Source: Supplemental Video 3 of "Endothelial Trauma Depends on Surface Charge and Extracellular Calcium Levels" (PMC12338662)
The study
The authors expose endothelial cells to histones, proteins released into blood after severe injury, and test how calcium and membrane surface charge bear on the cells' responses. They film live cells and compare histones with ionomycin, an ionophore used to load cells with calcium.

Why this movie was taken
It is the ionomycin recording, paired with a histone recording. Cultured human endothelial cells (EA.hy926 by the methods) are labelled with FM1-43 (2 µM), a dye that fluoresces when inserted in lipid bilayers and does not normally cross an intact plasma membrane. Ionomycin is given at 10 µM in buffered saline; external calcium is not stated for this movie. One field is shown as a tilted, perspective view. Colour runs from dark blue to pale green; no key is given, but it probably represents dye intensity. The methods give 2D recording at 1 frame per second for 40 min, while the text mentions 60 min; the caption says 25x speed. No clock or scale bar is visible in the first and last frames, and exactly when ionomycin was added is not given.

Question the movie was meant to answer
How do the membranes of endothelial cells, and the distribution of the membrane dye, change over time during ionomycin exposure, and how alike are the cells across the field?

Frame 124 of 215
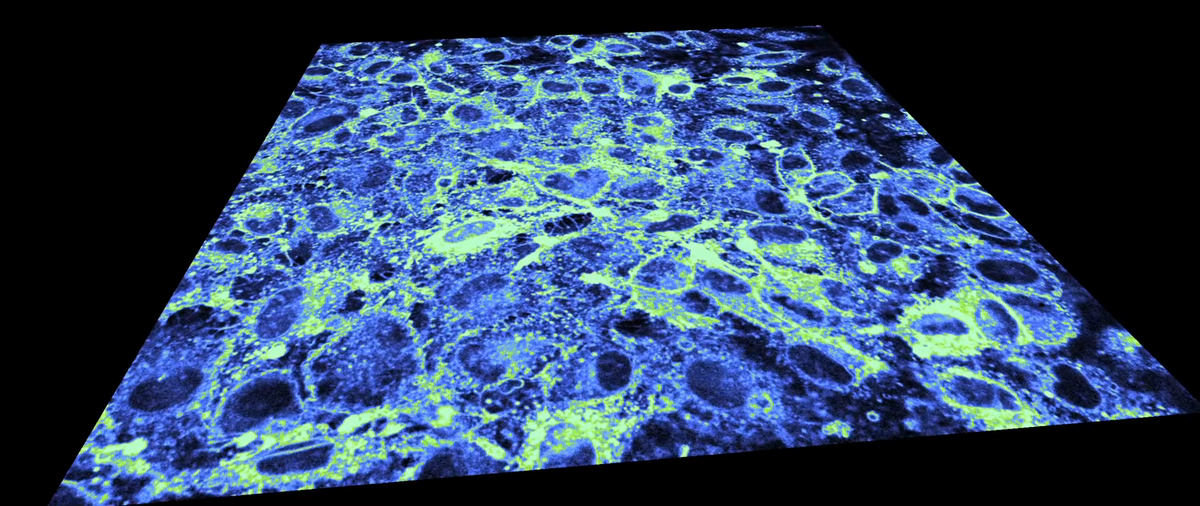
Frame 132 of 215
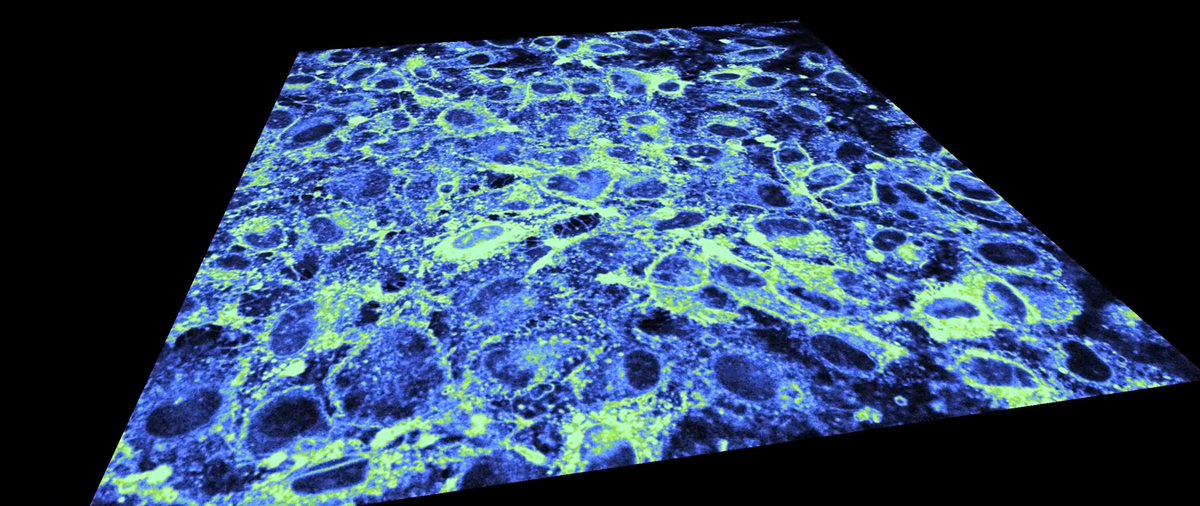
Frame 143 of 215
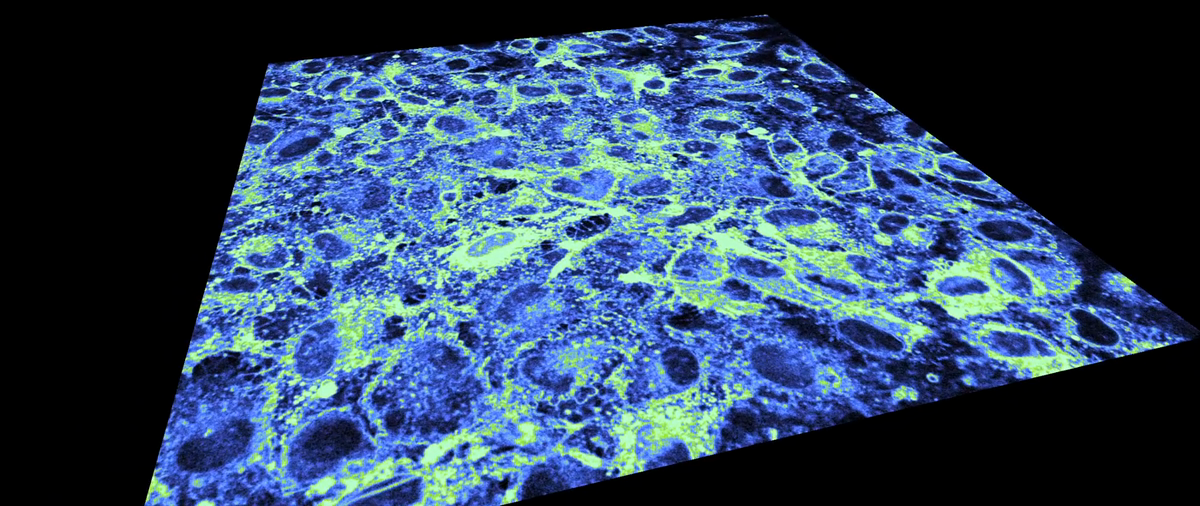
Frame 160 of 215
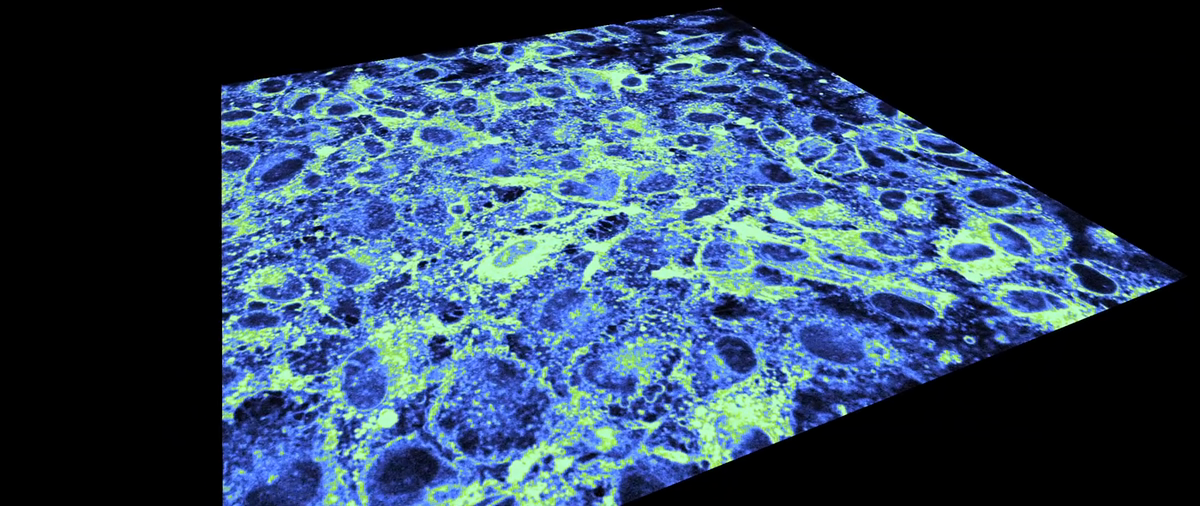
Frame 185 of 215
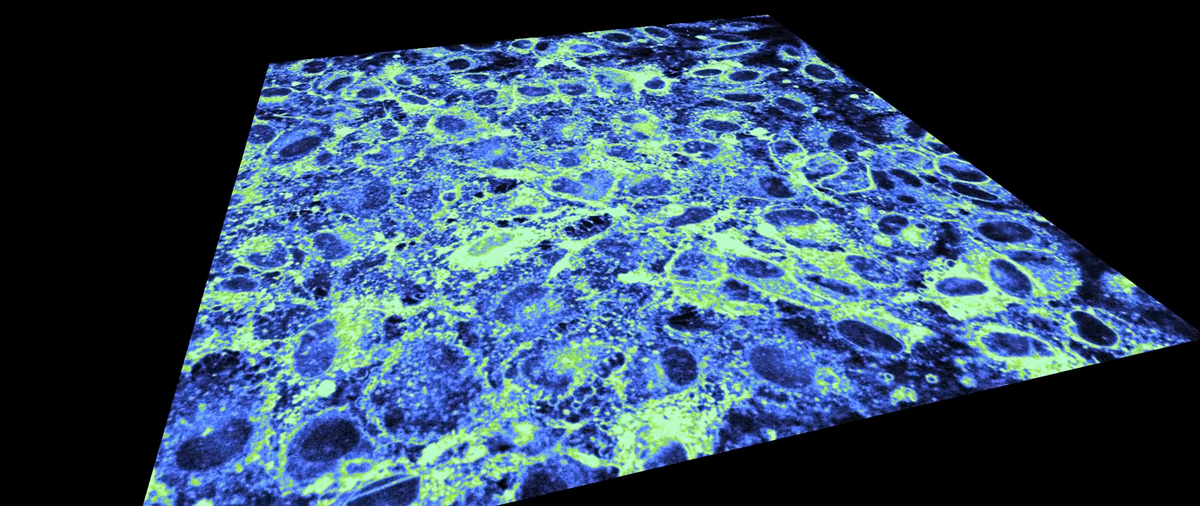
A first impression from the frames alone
Finger-like projections give way to rounded, rimmed spaces that grow without retracting. Seen in frames: short projections line the margin early. From about frame 130, round dark-centred spaces with labelled rims replace them, then enlarge and persist to the end while surrounding cytoplasm stays intensely labelled. Established knowledge: ordinary cortical blebs extend and retract within minutes, whereas loss of membrane-cortex attachment can produce lasting ones. Inference: microvilli or filopodia may supply membrane to the blebs after their actin cores are lost. The delay after loading began suggests a late threshold in this cell, not an immediate calcium response.

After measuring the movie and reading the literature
Calcium-loaded cell grows lasting bubbles between its fingers
In one blood-vessel lining cell and an adjoining gap, treated with a calcium-loading drug, three of six tracked membrane-rimmed spaces appeared late and grew without lasting shrinkage, while the one surface finger measured stayed in place; the source paper already describes late blebs.

The proposed conversion of fingers into bubbles is not borne out: the one finger I measured stays, with tip brightness 480-532 from first to last frame. The tests that would identify the spaces (z-stack, cytosolic marker, actin or ezrin reporter, dye-only and calcium-free movies) are not in this material.

What is seen is narrower. After flattening and registering the rotating view, 3 of 6 tracked spaces appear late and grow without lasting shrinkage. A, on the bright cell's margin, goes from nothing at any sampled frame to 125 to 12 px2 at 130 and 89 at 215. D, on the same cell, goes from 8 (145) to 54. F, in the neighbouring gap, goes from 25 (140) to 84. The other three differ: E is visible by frame 10, falls to 18 and only later reaches 98; C is enclosed from the start; B rises to 41 and then shrinks to 21. One pre-existing ring stays at 99-119 px2, which argues against focus or tilt. Onsets are staggered, so a single late step in this cell is not supported, and calcium was not imaged.

By eye, A, B and C sit between fingers or at their bases. The best reading of A and D is late plasma-membrane blebs, about 60%. Against it, A's interior is as dark as the medium (144 against 128), and both sites were open medium early, so a gap sealed between fingers (about 22%) remains serious. Internal vacuoles and a focus change are less likely. Loss of membrane-cortex attachment is inference.

One bleb measured in each of two other movies also enlarges: ionomycin Video 6, 2,738 to 7,880 px2 (frames 180-360), and histone Video 11, 1,355 to 4,544 px2 (60-267). Both have falls: Video 6 drops to 4,230 at the end, where haze fills the bleb although its outline looks large, and Video 11 dips at 190. Three other opened movies were not measured.

The phenomenon is in the source paper. Figure 4's legend gives dye entry, filopodia, then large blebs as the final response. Figure 2B/C seems to be this same field turned 180 degrees, with blebs arrowed on other cells. I found no growth curve or statement on retraction. The nearest outside paper opened, PMC7817837, shows an ionophore prolonging, enlarging and fusing blebs in DLD1 cells.

What is left as new is the position of three spaces beside persisting fingers in one cell. It is a small, untested point about an already described end stage.

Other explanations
1. Gaps between fixed fingers that become bridged and trap medium, about 22%. For: A, B, C lie between fingers; slots at B and C are enclosed early; A's lumen matches medium; sites were open before. Against: A and D had no earlier enclosed slot, then round up and bulge.
2. Internal vacuoles or dilated compartments, about 10%, more likely for E and F, whose outer edge is unclear (E pre-exists). Against for A: its thin rim faces the medium.
3. Focus or cell-height change, about 8%. For: the bright cell's nuclear haze falls from 375 to about 240 (frames 110-200) around onset. Against: one neighbouring ring (99-119 px2) and one finger tip (480-532) are constant.
4. Fingers losing actin and donating membrane: came out against for the one finger measured; unresolved microvilli remain untested.
5. Late calcium threshold in this cell: untested, as calcium was not imaged; staggered onsets give it no support.

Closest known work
Nearest: PMC12338662 (opened; source): same drug, dye and apparently the same field; filopodia, then large terminal blebs. No tracking or statement on retraction found.
PMC7817837 (opened, passages): ionophore 4-bromo-A23187 prolonged bleb expansion, increased bleb size and fused blebs in already blebbing DLD1 cells, with actin and calcium reporters. Same: large, long-lived blebs with calcium. Differs: cell type, reporters, 10 min.
PMC3918691 (opened, passages): ionomycin disrupted actin within 10 min and released microparticles in S49 cells; no projections or bleb tracking.
PMC5532237 (search opening only): blebs favour concave regions in Dictyostelium, which would fit notches between fingers.
PMC4632591 (search opening only): blebs thought to retract as a cortex reforms.
Left as new: only the position of 3 spaces (A, B, C) beside persisting fingers in one cell, identity unproven.

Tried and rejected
Field-wide round-space detector: marks ordinary gaps in frame 1; backward tracking called 69 of 88 late spaces already present at frame 95 and drifts to neighbours, so it does not date onsets, and it gives no support for late onset across the field. Its drop to 32 of 86 at frame 165 is a corner-fit failure. Cytoplasm of the target cell was near the top of the colour scale from frame 1, so dye loading could not be timed. Absolute size and time not fixed: scale bars and durations in the paper disagree. Searches (titles and abstracts) found no finger-to-bleb conversion in ionomycin-treated endothelium.

